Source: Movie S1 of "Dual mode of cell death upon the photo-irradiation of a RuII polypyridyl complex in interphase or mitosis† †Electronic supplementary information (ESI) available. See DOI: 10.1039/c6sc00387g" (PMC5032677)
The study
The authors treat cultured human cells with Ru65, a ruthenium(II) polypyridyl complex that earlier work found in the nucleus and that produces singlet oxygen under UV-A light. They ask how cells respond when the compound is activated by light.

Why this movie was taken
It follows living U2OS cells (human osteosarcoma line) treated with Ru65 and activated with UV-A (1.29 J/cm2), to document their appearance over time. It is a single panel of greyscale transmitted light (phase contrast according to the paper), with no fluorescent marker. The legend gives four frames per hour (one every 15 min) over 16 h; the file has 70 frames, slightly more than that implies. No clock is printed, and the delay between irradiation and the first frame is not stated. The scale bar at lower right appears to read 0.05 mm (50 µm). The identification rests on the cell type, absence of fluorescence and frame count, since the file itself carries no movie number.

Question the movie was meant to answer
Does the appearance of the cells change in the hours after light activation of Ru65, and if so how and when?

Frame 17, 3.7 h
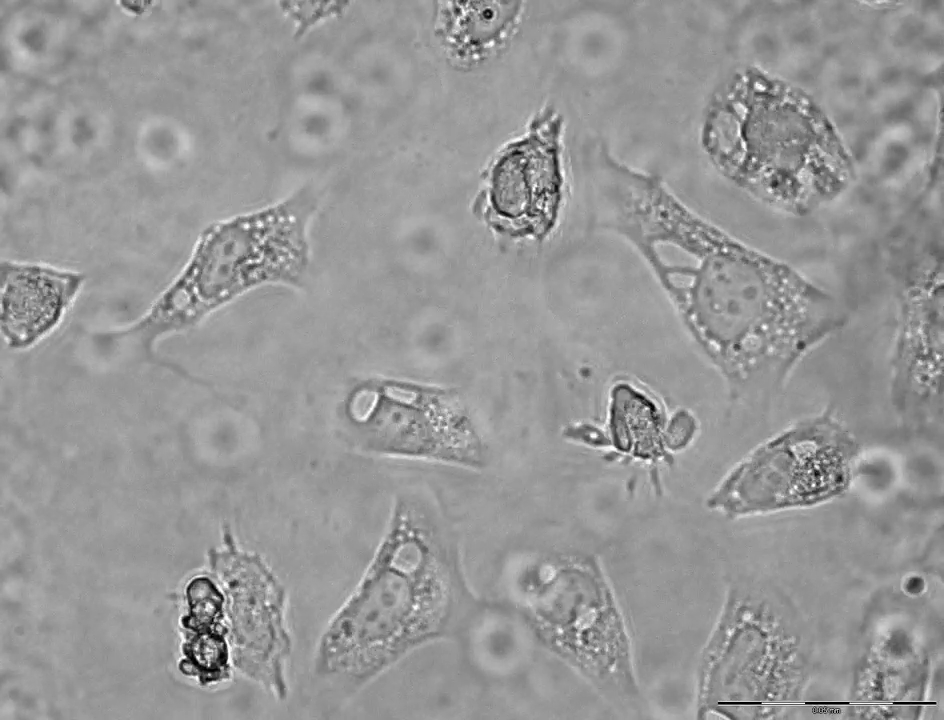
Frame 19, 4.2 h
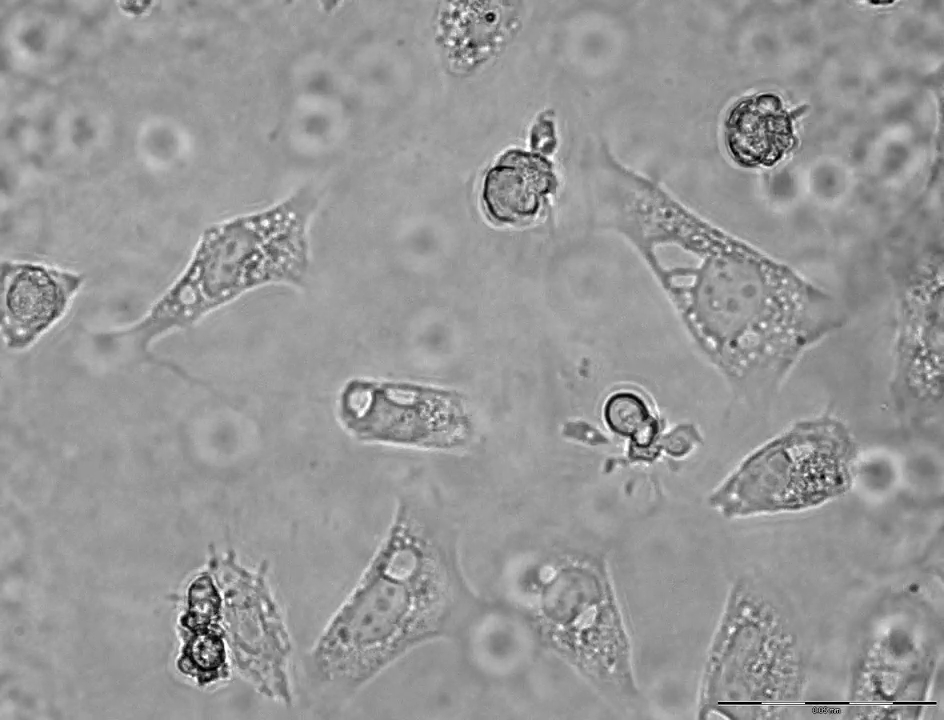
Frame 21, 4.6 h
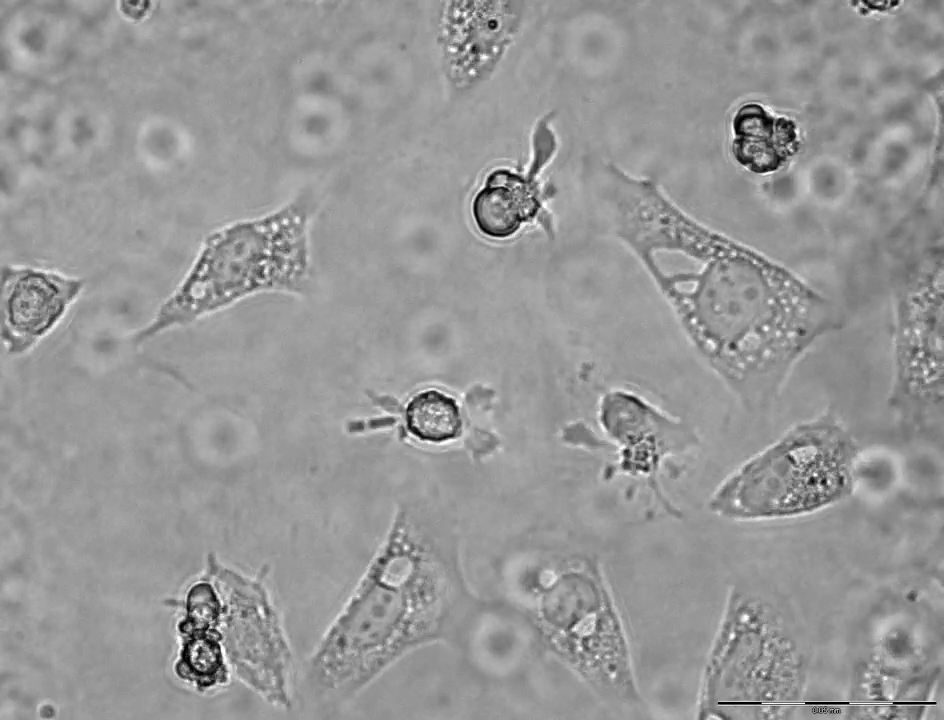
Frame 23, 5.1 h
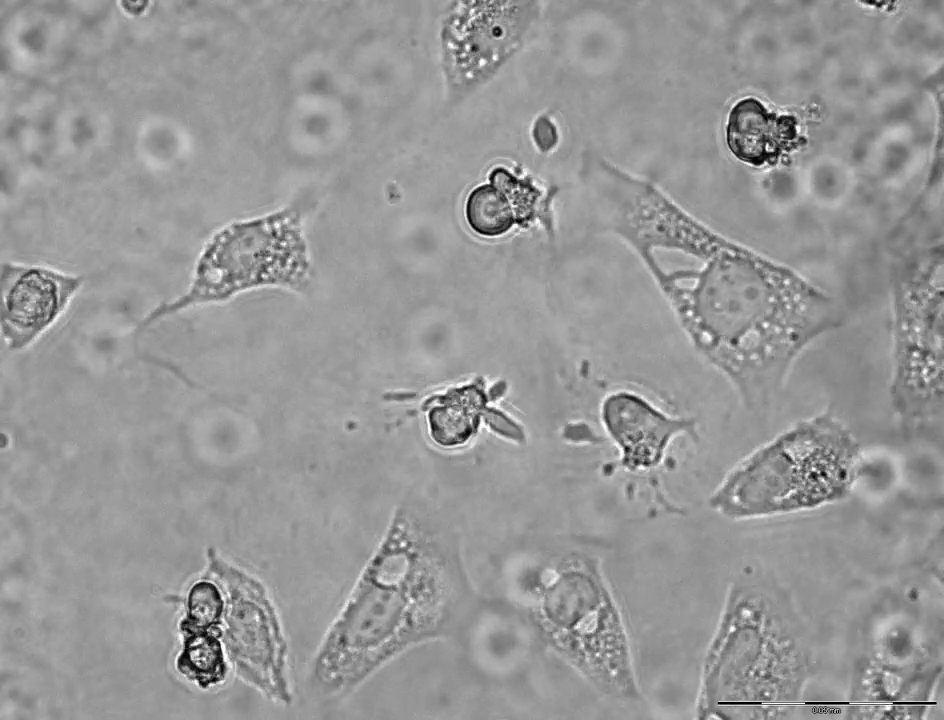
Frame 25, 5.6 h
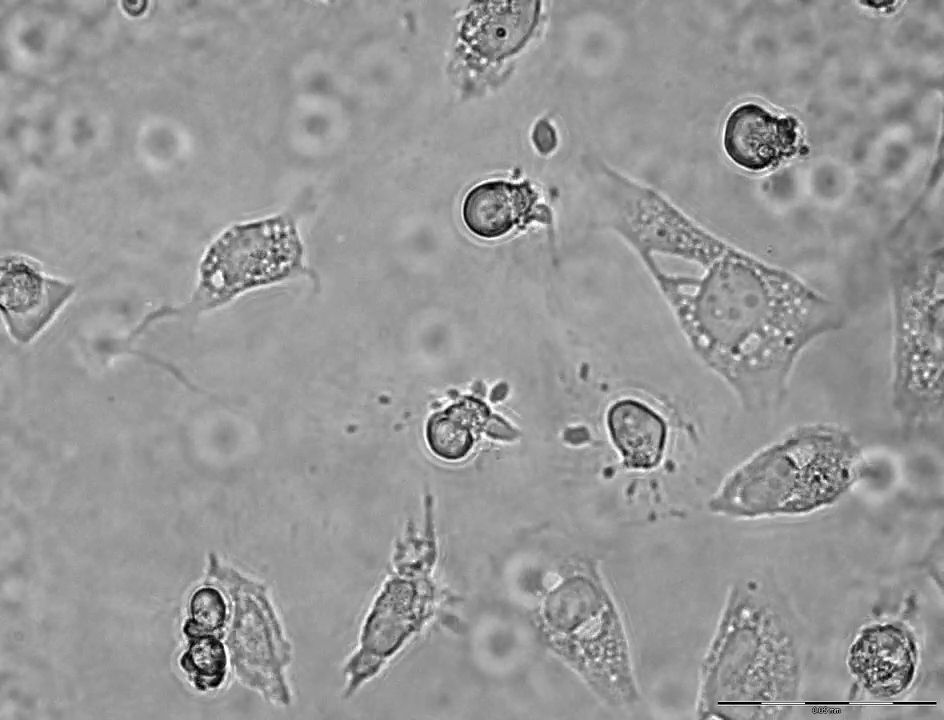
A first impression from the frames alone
Contraction and membrane failure run on separate clocks, with delays from about 3 to nearly 9 h. Seen: four cells contract between about 3.0 and 4.6 h, yet lose density at about 7.2 h (small), 8.6 h (upper-right), 10.9 h (central) and 12.3-12.5 h (large). The large cell's sphere therefore stays dense for almost 9 h, longer than the two-to-seven-hour range in my summary. The right-hand cell contracts later, at 6.3 h, but fails by 9.0 h. Each dense-to-pale switch usually takes one or two frames. Inference: the order of contraction does not set the order of failure, so barrier loss looks like a second threshold event, perhaps ATP exhaustion, lipid peroxidation or NINJ1-type rupture, and not the end of one steady decline.

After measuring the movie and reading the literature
Shrunken dying cells turn pale after uneven delays
In one field of light-treated cells, 12 of 17 first shrank suddenly and later turned pale, as if their membranes had given way, after delays of about 1.5 to 9 hours; whether the two events are timed independently cannot be settled with so few cells.

Two tests this finding needs are missing: no dye marks membrane failure, and no second U2OS field exists. The strongest part of the reader's inference, that contraction order does not set failure order, is not shown.

What is seen is a two-step death in 12 of 17 scored cells. A spread, vacuolated cell collapses, usually within one or two frames, into a dark blebbing body. Later it loses its dark rim and leaves pale granular remains, in several cells beside a faint balloon. The delay is 1.4-8.6 h, median 4.3 h. Matching the stills of Fig. 4b to the movie suggests 15 min per frame and a first frame about 1 h after light, which stretches the range to 1.5-9.25 h (inference). Drift, repeated frames and focus do not explain the switches.

In those 12 cells, early contractors tend to fail early: Spearman 0.83, 52 of 61 pairs. Because failure must follow contraction, I compared this with constrained permutations: P=0.003, or 0.028 without the paired cells. Adding the two ambiguous cells and the one that rounded but never failed weakens it to P=0.08, and to 0.29 without the pair. I favour a waiting time that starts at contraction, at about 0.6, but a clock started by the light remains possible.

Suddenness also needs narrowing. The upper-right rim is flat until it fails, but in 4 of 11 regions more than half the dark rim had gone three frames earlier. Gradual decline to a threshold is not excluded. Footprint did not predict delay in seven cells.

The likely biology is apoptosis-like contraction passing into secondary necrosis in a dish without phagocytes. Membrane failure, caspase involvement, and NINJ1, gasdermin E, lipid peroxidation or ATP loss are all untested. The other two movies last 3 h.

The paper prints the stages in Fig. 4b but discusses vacuoles, and Fig. 4a shows little Annexin-V or PI rise. Figs S6 and S9 show attached vacuolated cells at 24 h, so this field may be atypical, or dead cells may be lost in handling (methods).

Nearest known is PMC5216131, with blebbing then ballooning secondary necrosis; apoptotic bodies lasting 3-6 h are also reported. What remains new is a set of 12 delays for this treatment. A side lead on fragments failing separately or with their cell rests on three cells and is mixed.

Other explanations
1) Separate clocks both started at irradiation (reader's strong form). Rejected in the clear 12 (P=0.003) and weakly without the pair (P=0.028), but not once ambiguous cells enter (P=0.08-0.29). About 0.25.
2) One constant delay: rejected, 1.4-8.6 h.
3) Gradual decline ending at a threshold. Not excluded: 4 of 11 regions had lost over half their dark rim three frames before failure, others switch sharply. About 0.3 as a contributor.
4) Delay set by cell size: footprint against delay rho 0.18, p=0.70, n=7. Unsupported, low power.
5) Primary paraptosis-type lysis: fits the top and lower-right cells (short or no dense phase, ballooning), not the blebbing majority. About 0.1 as a full account.
6) NINJ1, gasdermin E, lipid peroxidation or ATP exhaustion: untestable without labels or inhibitors.
7) Focus, drift or display artefact: <0.02.

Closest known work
Nearest: PMC5216131 (opened, passages): time-lapse of macrophages blebbing, then ballooning into secondary necrosis through DFNA5/GSDME. Same sequence; different cell and trigger; passages gave no per-cell delays.
PMC6994697 (opened, passages): label-free phase imaging of blebbing and lytic death. Same readout type; different treatments; no delay distribution in passages read.
PMC12401683 (opened, passages): apoptotic bodies stable about 3-6 h, lysis regulated by NINJ1. Similar lag, for bodies rather than whole cells.
PMC10657445 (opened, passages): NINJ1 in secondary necrosis; mechanism, not tested here.
PMC5682879 (opened, passages): death and lysis separable in pyroptosis, single cells, minutes apart.
PMC6288192 (opened, passages): blebbing over 4 h, no apparent effect of GSDME loss on secondary necrosis.
PMC8720079 (opened): nothing on timing in the passages returned.
Left as new: only the per-cell delays for 12 U2OS cells after Ru65 and UV-A.

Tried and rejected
Firm rejection of independent clocks: withdrawn after adding ambiguous cells. Universal abrupt failure: withdrawn, 4 of 11 regions fade beforehand. Cell size as predictor: nothing found, n=7. Clustered failures: P=0.20. Drift: an apparent 4-6 px whole-frame shift was absent from three background patches. Automated area tracking failed for bottom-centre and broke up in early frames of small and bottom-right; those events rest on strips and dark-pixel traces. Not run, because the material does not exist: dye entry, caspase, NINJ1 or ferroptosis tests, replicate U2OS field, untreated U2OS movie.

